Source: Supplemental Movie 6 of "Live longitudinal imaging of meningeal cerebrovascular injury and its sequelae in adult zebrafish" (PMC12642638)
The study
The authors use a calibrated ultrasonic dental scaler to rupture blood vessels in the meninges of anaesthetised adult zebrafish, aiming not to breach the skull, and image vessels and immune cells through the intact, translucent skull of living fish.

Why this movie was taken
To look at blood flow near a fresh injury. The injury is made at the confluence of sinuses; the vessel filmed is the superior sagittal sinus (SSS), just anterior to it. Fish: adult Tg(kdrl:mcherry)y205. Magenta is kdrl:mcherry, marking blood vessels; teal is fluorescent FluoroMax beads (20 µm according to the text) injected into the circulation, which report flow. The movie opens with a drawing of the head and dural vessels beside a stereomicroscope image of a fish head. Later, live confocal views of an SSS segment are stacked: "Before" injury on top, "After" below (about 10 minutes after injury). Scale bars 25 µm. "1.0 min" is printed under each bar in the last frame, probably a clock; the frame interval is not given.

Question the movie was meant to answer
How does bead movement through the SSS compare before and shortly after the nearby injury?

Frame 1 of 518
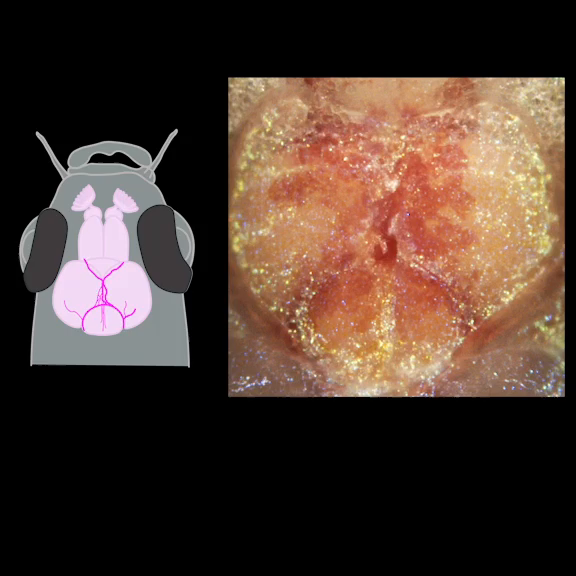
The dural veins of the adult zebrafish collect blood from the brain surface under a thin, translucent skull. The drawing shows the superior sagittal sinus (SSS) running along the midline over the optic tectum to the confluence, where it meets the vessels arching around the cerebellum. In mammals the SSS drains backward into the confluence, but the zebrafish may differ: in another recording from this study, tracked neutrophils in the sinus run toward the end that appears to be anterior. A rupture at the confluence could divert blood out of the circulation, and a clot or tissue pressure there could block the SSS's outlet or, if flow runs forward, its supply. Circulating beads will test this: they move only as the plasma carries them, while kdrl:mcherry marks the endothelial wall.

The head appears to have bled already. Haemoglobin gives the contrast here, and a dense pool of blood sits at the midline between the tectum and cerebellum, where the drawing places the confluence. Blood also extends forward along the midline and in broad, ragged-edged patches over the tectum and cerebellum, too diffuse to be confined to sinuses. This probably represents meningeal haemorrhage spreading beneath the skull, although without an uninjured view, some of it could be normally filled vessels. A still image cannot show whether bleeding continues or whether the SSS is flowing.

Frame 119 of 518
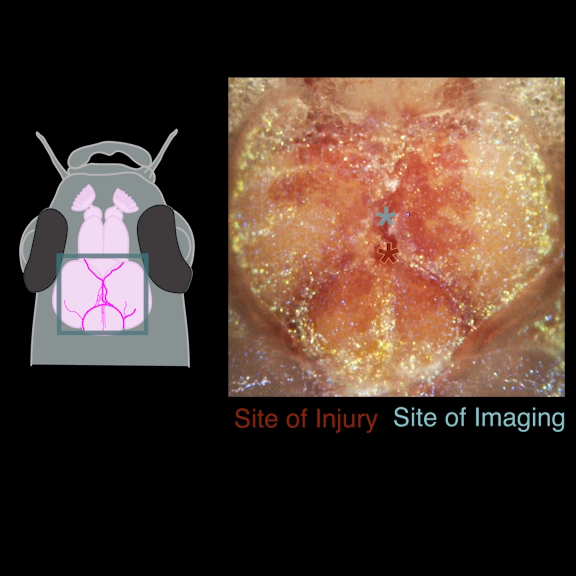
The bleed shows no change, but because this is the same still photograph, that says nothing about whether it has clotted. The injury marker falls on the dense midline pool between tectum and cerebellum, which supports reading that pool as blood from the ruptured confluence.

The imaging site lies a short way forward along the midline, on the superior sagittal sinus (SSS), within the blood-stained region. If the sinus drains backward, this stretch is upstream of the rupture: a clot, vessel constriction or pressure from pooled blood would raise outlet resistance, and beads here should slow, stall or oscillate even if the local wall is intact, whereas an open tear would offer a low-resistance leak toward which beads keep moving. If the sinus drains forward, this stretch is downstream, and a leak or clot at the confluence would instead starve it of flow. A body-wide fall in blood pressure could also slow the beads, so slowing alone would not prove blockage.

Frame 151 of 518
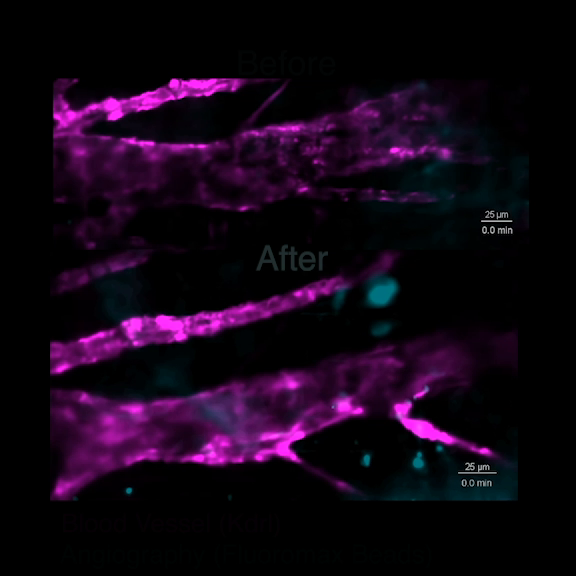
The superior sagittal sinus (SSS) is still an open, wall-bound channel about ten minutes after the nearby rupture. The kdrl:mcherry endothelium outlines a trunk roughly 40–55 µm wide in both views once their different scale bars are considered, so this stretch has not collapsed or visibly torn. The mottled signal across each trunk is probably endothelium of the wall facing the objective. Slimmer vessels run beside or join the sinus. Their layouts differ between views, so the segments may not match exactly and small differences in calibre mean little.

After injury, compact bead-channel bodies lie outside the labelled vessels, one about 20 µm across and others much smaller; the uninjured view has only diffuse haze. They could be beads that escaped through the rupture, but autofluorescent cells or material are equally possible. A faint patch overlies the injured SSS, perhaps a bead. Both clocks read 0.0 min, so an open lumen does not yet tell us whether blood is flowing.

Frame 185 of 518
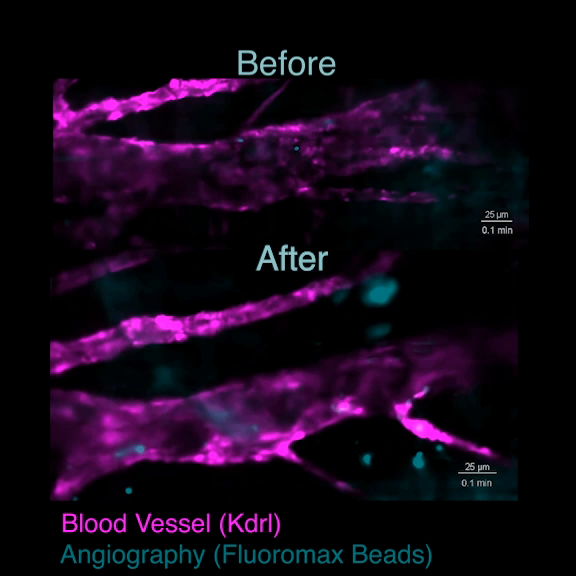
Blood flows quickly through the superior sagittal sinus (SSS) about ten minutes after the nearby rupture, so the confluence injury has not stopped flow here. The clocks put successive images about 0.15–0.17 s apart, close enough to follow some beads. Before injury, one compact bead of roughly 10–15 µm crosses the trunk in four successive images, covering about 225 µm toward the trunk's broader end, or roughly 450 µm/s. After injury, probable pairs in successive images move the same way by about 90–150 µm per image, so the sinus still drains in its original direction at a comparable speed.

Many beads are drawn out along the vessel axis, as expected of fast motion during image capture. After injury they appear near both walls and in mid-lumen, so no obvious clot fills this stretch. The narrowest look about 5 µm wide, below the stated 20 µm, and the larger ones could be clumps or lie out of focus.

The faint patch over the injured SSS stays put, so it is not a circulating bead as I suggested. The bodies outside the vessels also stay fixed, consistent with trapped beads or autofluorescent tissue.

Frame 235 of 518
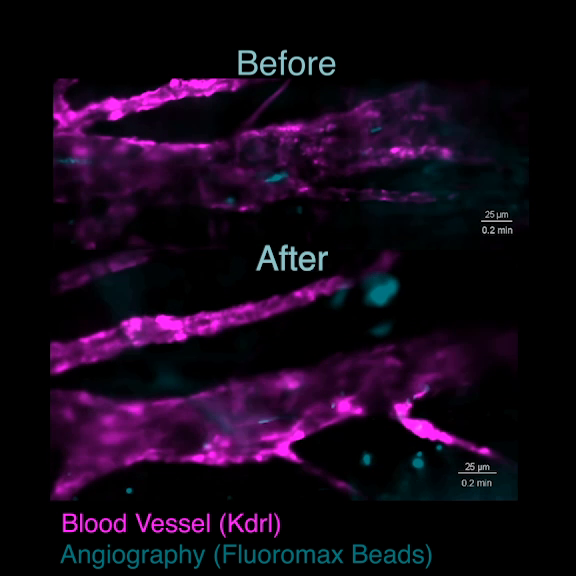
Plasma keeps carrying beads through the superior sagittal sinus (SSS) toward its broader end after the rupture, with no sustained stall as the clock goes from 0.1 to 0.2 min. In the injured fish a bright bead moves about 125 µm between two images, and later several cross together, some drawn into streaks of about 30–45 µm. Before injury, a compact bead is followed over four images and covers about 285 µm in half a second, close to 600 µm/s. Empty images are interspersed with busy ones in both views, which probably reflects how few beads circulate, so a brief lull is not evidence of blockage.

Pauses also occur at the wall. After injury, a plump bead-like body appears at the same place beside the wall in two successive images and then leaves. Before injury, a bead of about 8 µm creeps a few micrometres along the wall and then stops for well over a second, so brief arrest is not specific to injury.

A tiny bead-channel spot recurs at one place beside the injured sinus's wall, perhaps an adherent bead or autofluorescence, but the lumen around it stays open.

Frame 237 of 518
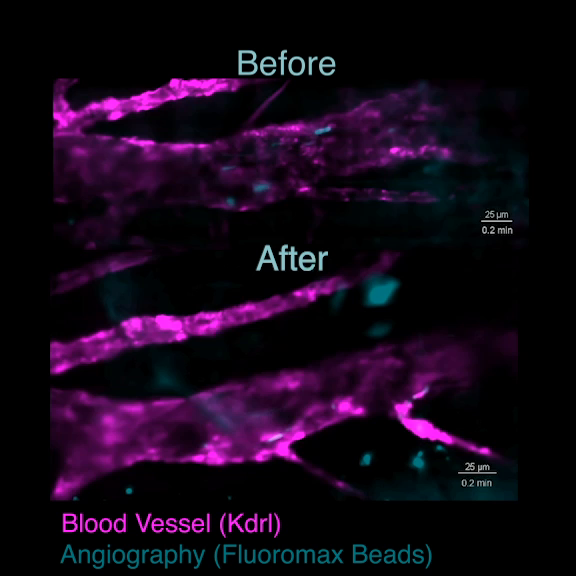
Before injury, plasma in the superior sagittal sinus (SSS) carries beads at several depths, and probably at different speeds. The long, broken streaks, up to about 36 µm, lie toward mid-lumen, while shorter ones lie elsewhere. Laminar flow, fastest at the centre, could do this, but bead depth and image timing also affect streak length.

After injury, the sinus still exchanges beads, but only one clear short streak, about 10 µm, is present at the first and last moments, the later one near a side-branch mouth. The hair-thin line between them runs past the vessel wall, so I do not count it as a bead. These moments together span only about a third of a second, so this scarcity is a momentary gap between beads and does not show slowing.

The bead arrested beside the uninjured sinus's wall has still not moved, after about two seconds, while other beads sweep past it. That fits weak adhesion or a slow wall layer, and it shows that stationary spots need not signal injury-induced clotting.

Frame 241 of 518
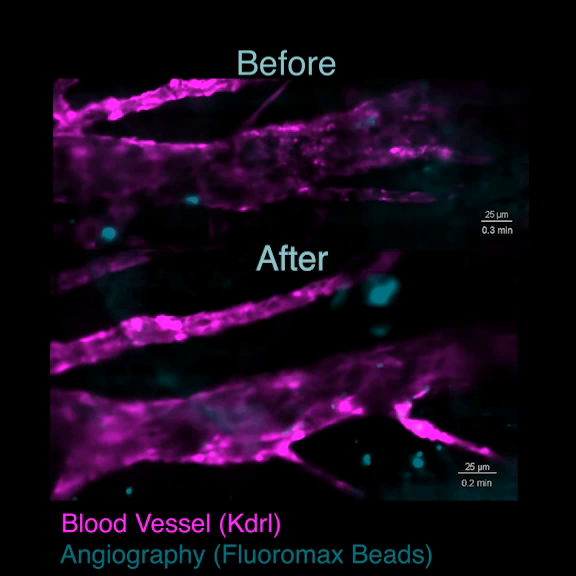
Before injury, the superior sagittal sinus (SSS) carries plasma at very different speeds across its width. The bead that had been held beside the wall for about two seconds comes free and moves about 30 µm toward the broader end over roughly 0.6 s, near 50 µm/s, about ten times slower than the fast beads in the trunk. Laminar drag at the endothelium would slow a bead this way, and so would repeated weak adhesion. Later sightings lie further the same way, including a round bead over a dim vessel beside the trunk, but they could be other beads.

After injury, flow continues unevenly: few beads, then several at once, then almost none, all within well under a second. One streak in the group reaches about 30 µm, similar to the long ones before injury. A streak at the stout branch stays fixed and does not report flow. The clocks have diverged slightly, so speeds cannot be compared moment by moment.

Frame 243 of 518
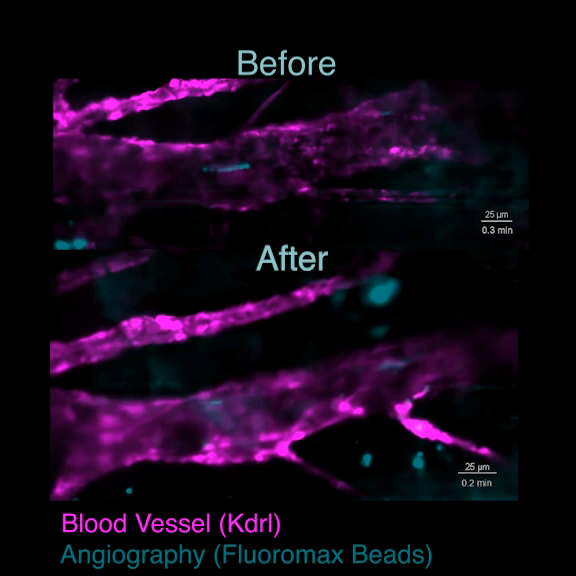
Before injury, plasma moves much faster in the middle of the superior sagittal sinus (SSS) than in the dim vessel beside it. The round bead over that vessel moves about 9 µm in one image, roughly 55–60 µm/s, away from the trunk and toward the trunk's broader end. It then probably becomes one of two round beads farther along the same path; the other is a newcomer, or the match is wrong. The side vessel therefore probably runs the same way as the sinus, and the round shape fits slow flow. In mid-lumen a single bead leaves a broken streak of more than 30 µm.

After injury, the SSS carries beads near both walls, two streaks of roughly 25 µm. Both are then gone, replaced by a short streak near one wall and a fainter one toward the narrower end. The short one could be an earlier bead that slipped about 18 µm toward the broader end in the slow wall layer, but I cannot verify its identity. Bead traffic near both walls shows that plasma still fills the width of the lumen.

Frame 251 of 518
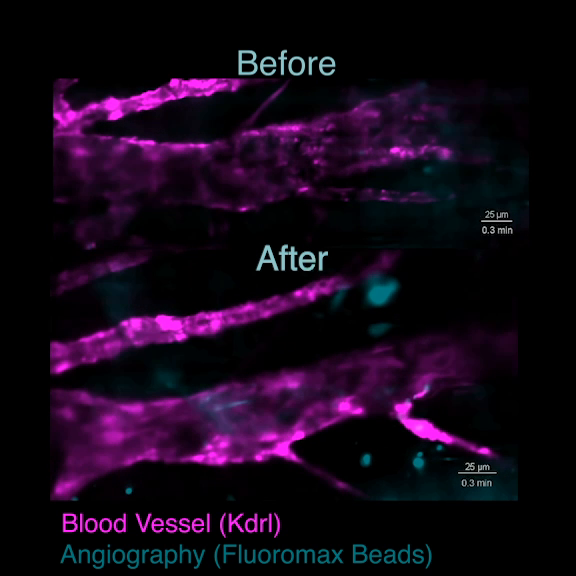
Before injury, the slow vessel beside the superior sagittal sinus (SSS) clears its two round beads over the edge of the view, at the sinus's broader end. One bead is cut off by that edge at the next moment, then neither remains. This supports drainage that way in the side vessel too. The SSS carries streaked beads of roughly 20–30 µm at first, but then its trunk is nearly empty for a little under a second. An uninjured sinus therefore has lulls too, probably because few beads circulate.

After injury, beads still cross the SSS during this lull in the other view: spots at first, then two or more beads together, one by the stout branch's mouth, then almost none, then a thin streak of about 20 µm near the opposite wall. The lumen is still perfused across its width, with no sustained stall or visible clot. Streak lengths here overlap those before injury.

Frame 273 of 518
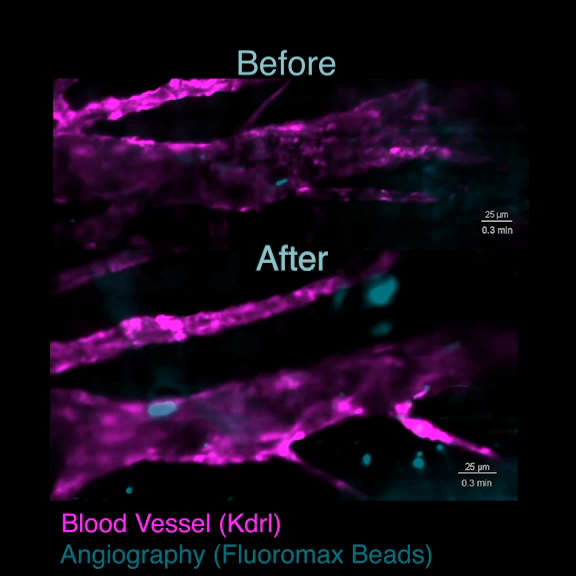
Plasma carries a large bead or clump swiftly through the injured superior sagittal sinus (SSS). At about 23 by 13 µm it is bigger than most beads here. A matching body lies near the narrower end one image earlier, so it has probably covered about 130 µm toward the broader end in about 0.15 s, or 800 µm/s or more. Its bulk and position beside the wall therefore do not mean adhesion or slow flow. Earlier, separate streaks of roughly 20–30 µm cross near one wall, in mid-lumen and by the branches, each gone by the next image, so beads use several routes across the open lumen.

Before injury, two compact beads enter together and a similar pair lies about 50–95 µm farther along in the next image, consistent with drainage the same way at different speeds in different layers. The trunk is then nearly empty for under a second before isolated beads return near the junction with the slim side vessel, probably separate beads following similar streamlines.

Intermittent passage therefore looks alike in both states, with no sign of sustained blockage or reversal.

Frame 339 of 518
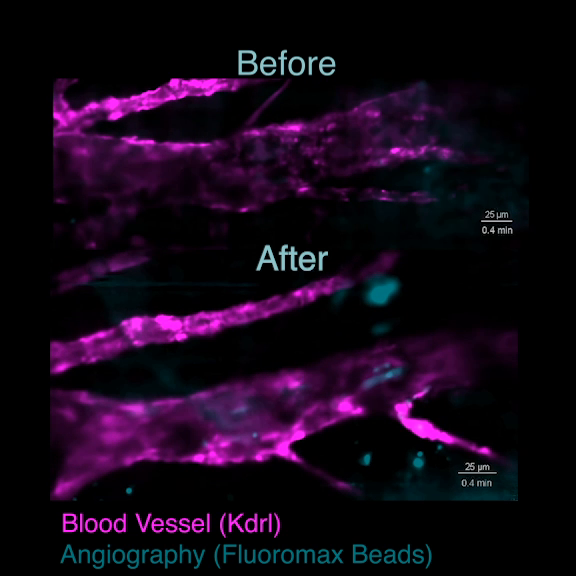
The injured superior sagittal sinus (SSS) keeps its lumen clear. The plump body is gone by the next moment, and further beads follow, including a mid-lumen streak of about 30 µm and later two large bright streaks side by side. Near the end several beads arrive almost together: neighbouring streaks toward the narrower end, a fainter mid-lumen streak and a small spot near the wall. Plasma is therefore still moving across much of the width.

Before injury, a plump round bead or clump of about 14 µm provides the clearest arrest so far. It arrives at roughly 100 µm per image, holds still within the trunk's outline for four images, about half a second, and by the next image a similar elongated body lies about 130 µm toward the broader end. It probably caught briefly on endothelium above or below the lumen, or met another object, then was swept off. Soon afterward another bead runs past one wall at about 480 µm/s over four images. Large bodies and brief arrests therefore belong to the uninjured sinus too.

Only a few images are shown, each held, while the clocks read about 0.4 min, so the apparent emptiness of both trunks there does not measure a lull.

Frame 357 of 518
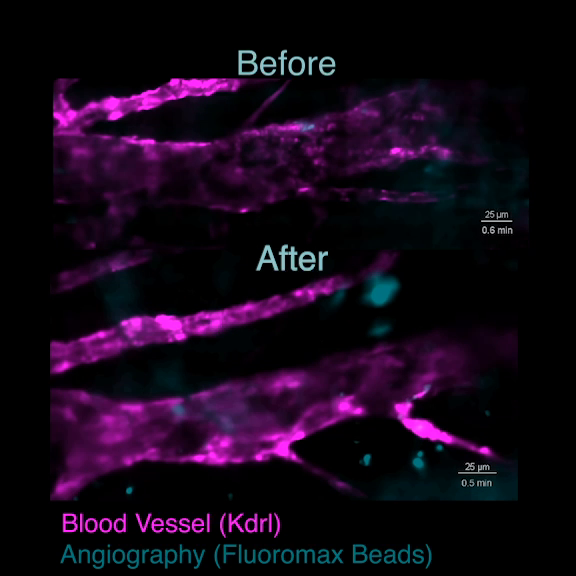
After the rupture, the superior sagittal sinus (SSS) is still well perfused. The group of beads near its narrower end is replaced by two thin streaks and a spot near the branch mouth, then by a streak of about 40 µm in the broad part of the trunk. The images are not evenly spaced in time here, so I cannot say these are the same beads. That streak matches the longest before injury, again arguing against marked slowing if capture settings matched. A round bead at the wall is followed by a similar one about 10 µm further toward the broader end, consistent with slow flow beside endothelium.

Before injury, the SSS stays sparsely filled. A faint bead near its wall is followed by a short streak toward the broader end, but that clock runs from 0.4 to 0.6 min over a handful of images, so at least one gap lasts seconds. A bead crosses this view in about half a second, so these are probably separate arrivals. The earlier tracks, not this interval, show that both states share the same drainage direction.

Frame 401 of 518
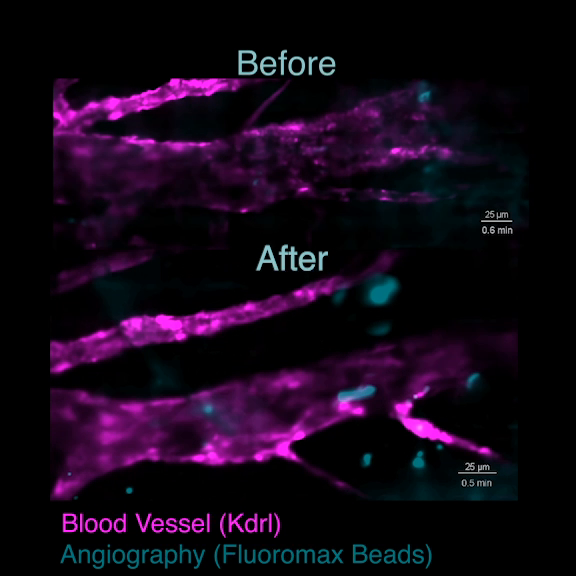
After the rupture, the superior sagittal sinus (SSS) drains strongly toward its broader end. A distinctively bright bead or small clump enters near the narrower end, then appears progressively farther along the trunk over four successive images, until the broader end's edge cuts it off. It covers roughly 250 µm in steps of about 70–105 µm, with no backward step. Each image is held on screen here, but the steps match those between single images earlier, so the true interval is probably near 0.15 s and the speed about 500–600 µm/s, similar to beads tracked before injury. Even by the clock alone, which stays at 0.5 min, the speed must exceed about 100 µm/s. Another bright streak then follows.

A round bead near the wall advances only about 30–50 µm per step the same way, as laminar drag would predict. Before injury, sparse sightings along the wall also shift that way, about 35 µm at a time.

A supply and an exit therefore both remain open. If the broader end is posterior, blood could be leaving through the confluence or leaking from its tear; if it is anterior, blood is still arriving from the direction of the confluence. A bead-channel spot also brightens beyond the stout branch and holds for four images, perhaps a briefly trapped bead.

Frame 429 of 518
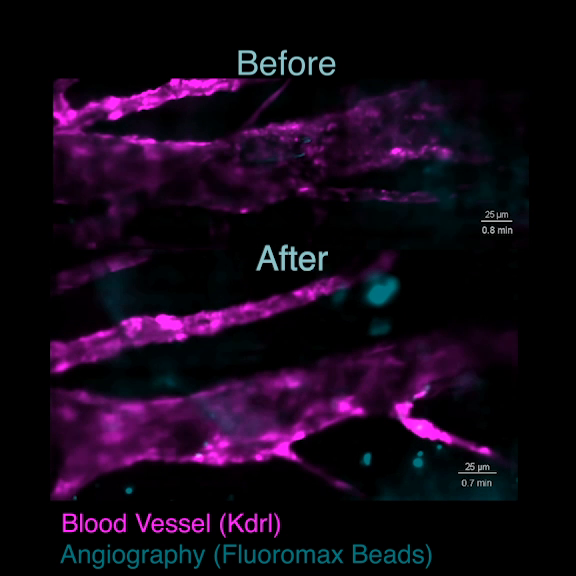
Plasma keeps the injured superior sagittal sinus (SSS) perfused across its width, with brief bursts of beads between short gaps. Two probable bead matches between neighbouring images cover about 140 and 85 µm toward the broad end. Several nearly parallel streaks cross mid-lumen together, and a bright one of about 35 µm follows near the wall opposite the branches. All clear within an image or two, which argues against a clot filling this stretch.

The injured view's clock jumps from 0.5 to 0.7 min at the start, so beads cannot be linked across that gap.

Before injury, one bead moves about 100 µm between images, within the range after injury, so drainage direction and speed look similar. Another appears to slow from about 90 to 55 to 40 µm per image as it follows the wall, as expected if it drifts into the slower layer by the endothelium. A round bead over the dim side vessel creeps only a few micrometres per image.

Tiny spots recur near the injured wall by the endothelial cluster. They could be slow or adherent beads or autofluorescence, but the lumen beside them stays open.

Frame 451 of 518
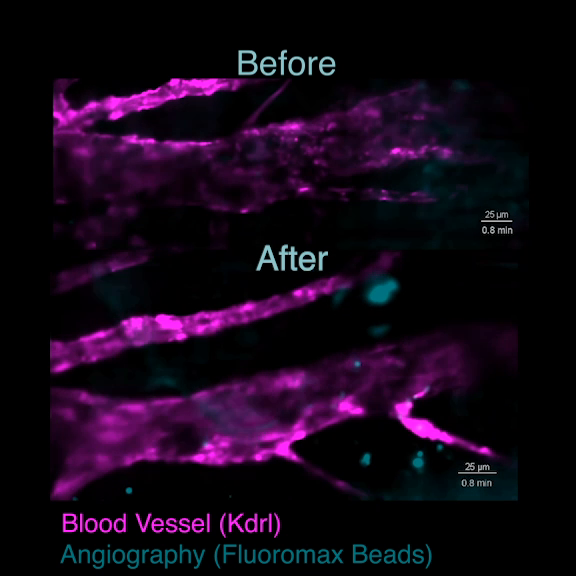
The injured superior sagittal sinus (SSS) keeps clearing beads in bursts late in the recording. Several cross at once in one image, on both the narrow and broad sides of the trunk; later, compact beads sit in mid-lumen and by a branch mouth, then two bright streaks of about 20–30 µm cross mid-lumen. Each group leaves the trunk almost empty within an image or so. A plump bead or clump beside the branch-side wall is followed in the next image by a compact one at the broad end, about 105 µm farther on, so large bodies do not lodge here.

A small round bead of about 5 µm behaves differently. It slides about 20 µm along the wall opposite the branches, then holds its position for at least five images, about 0.7 s, while others pass. It may be weakly adherent or sitting in near-still plasma at the wall, but so brief an arrest cannot show clotting, and beads paused before injury too.

Before injury, the SSS carries beads toward the broader end early on, one stepping about 80 µm in an image, and then isolated streaks of nearly 30 µm before only faint specks remain for about a second. Busier traffic after injury probably reflects bead supply, so it does not by itself mean faster flow.

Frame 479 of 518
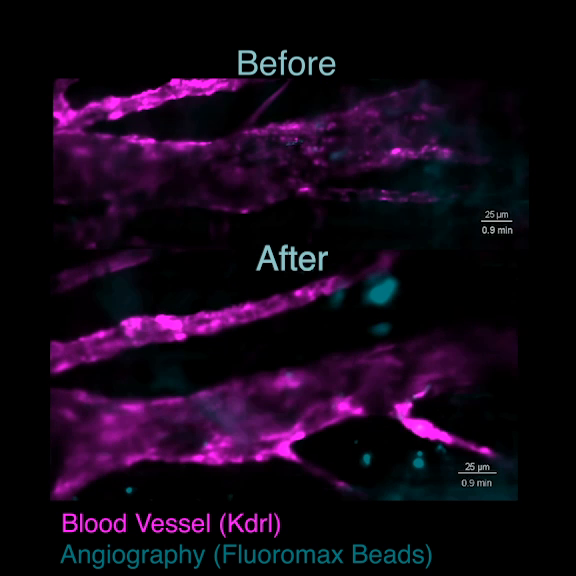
Plasma is still flowing through the injured superior sagittal sinus (SSS), and nothing lodges lastingly in its lumen. The small bead held at the wall opposite the branches stays for about 1.3 s in all and then disappears, so any adhesion was brief. A plump body then overlies the endothelial cluster by the branch-side wall for one moment. Next come a broken mid-lumen streak of about 30 µm and others of about 20–28 µm nearer the narrower end. The later ones lie upstream of the first, so they are new arrivals and do not indicate reversed flow.

A tiny spot at the endothelial cluster persists throughout, consistent with an adherent bead or autofluorescence, but beads pass it freely.

Before injury, two compact beads of about 15 µm can be followed clearly. One covers about 210 µm in two steps, near 650 µm/s; the other covers about 235 µm in three steps, near 490 µm/s, both toward the broader end. Compact beads in the uninjured trunk therefore travel fast, and a rounded outline alone does not mean slow flow. Streaks after injury remain as long as many seen before it, with no sign of marked slowing.

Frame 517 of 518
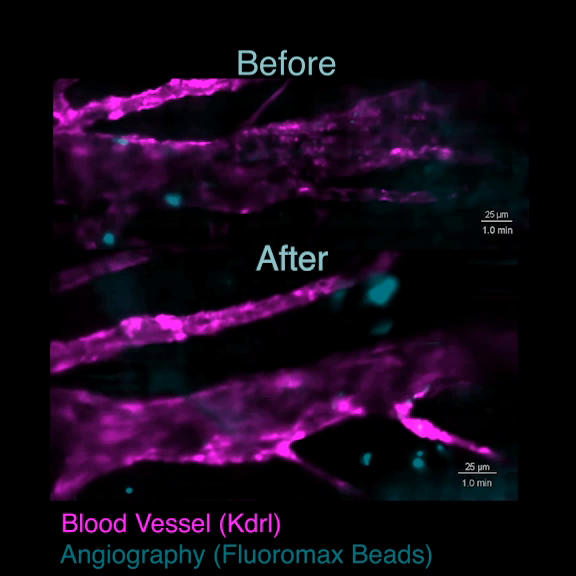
The injured superior sagittal sinus (SSS) stays open and perfused to the end of the minute. Bright streaks enter near the narrower end, one about 40 µm long, and another passes the stout branch's mouth. In one image at least four beads lie together, on both sides of the lumen and at the broad end, and all are gone in the next. A last plump streak of about 30 µm crosses before the final, nearly empty images. The tiny spot at the endothelial cluster flickers without growing, so it does not behave like an enlarging clot.

Before injury, isolated beads give way to a burst that shows the flow profile at once. Two beads enter near the narrower end and in the next image two lie about 110–150 µm farther toward the broader end; one then continues beside a wall. A rounded bead along the opposite wall moves only about 30 µm per image, and one over the dim side vessel creeps just a few micrometres. Fast trunk flow, a slower wall layer and a sluggish side vessel coexist in the uninjured sinus.

Overall, the nearby rupture has neither blocked nor reversed SSS drainage at about ten minutes, and bead speeds stay in the same range. A modest change cannot be excluded, and continued flow cannot distinguish an open confluence from leakage through its tear.

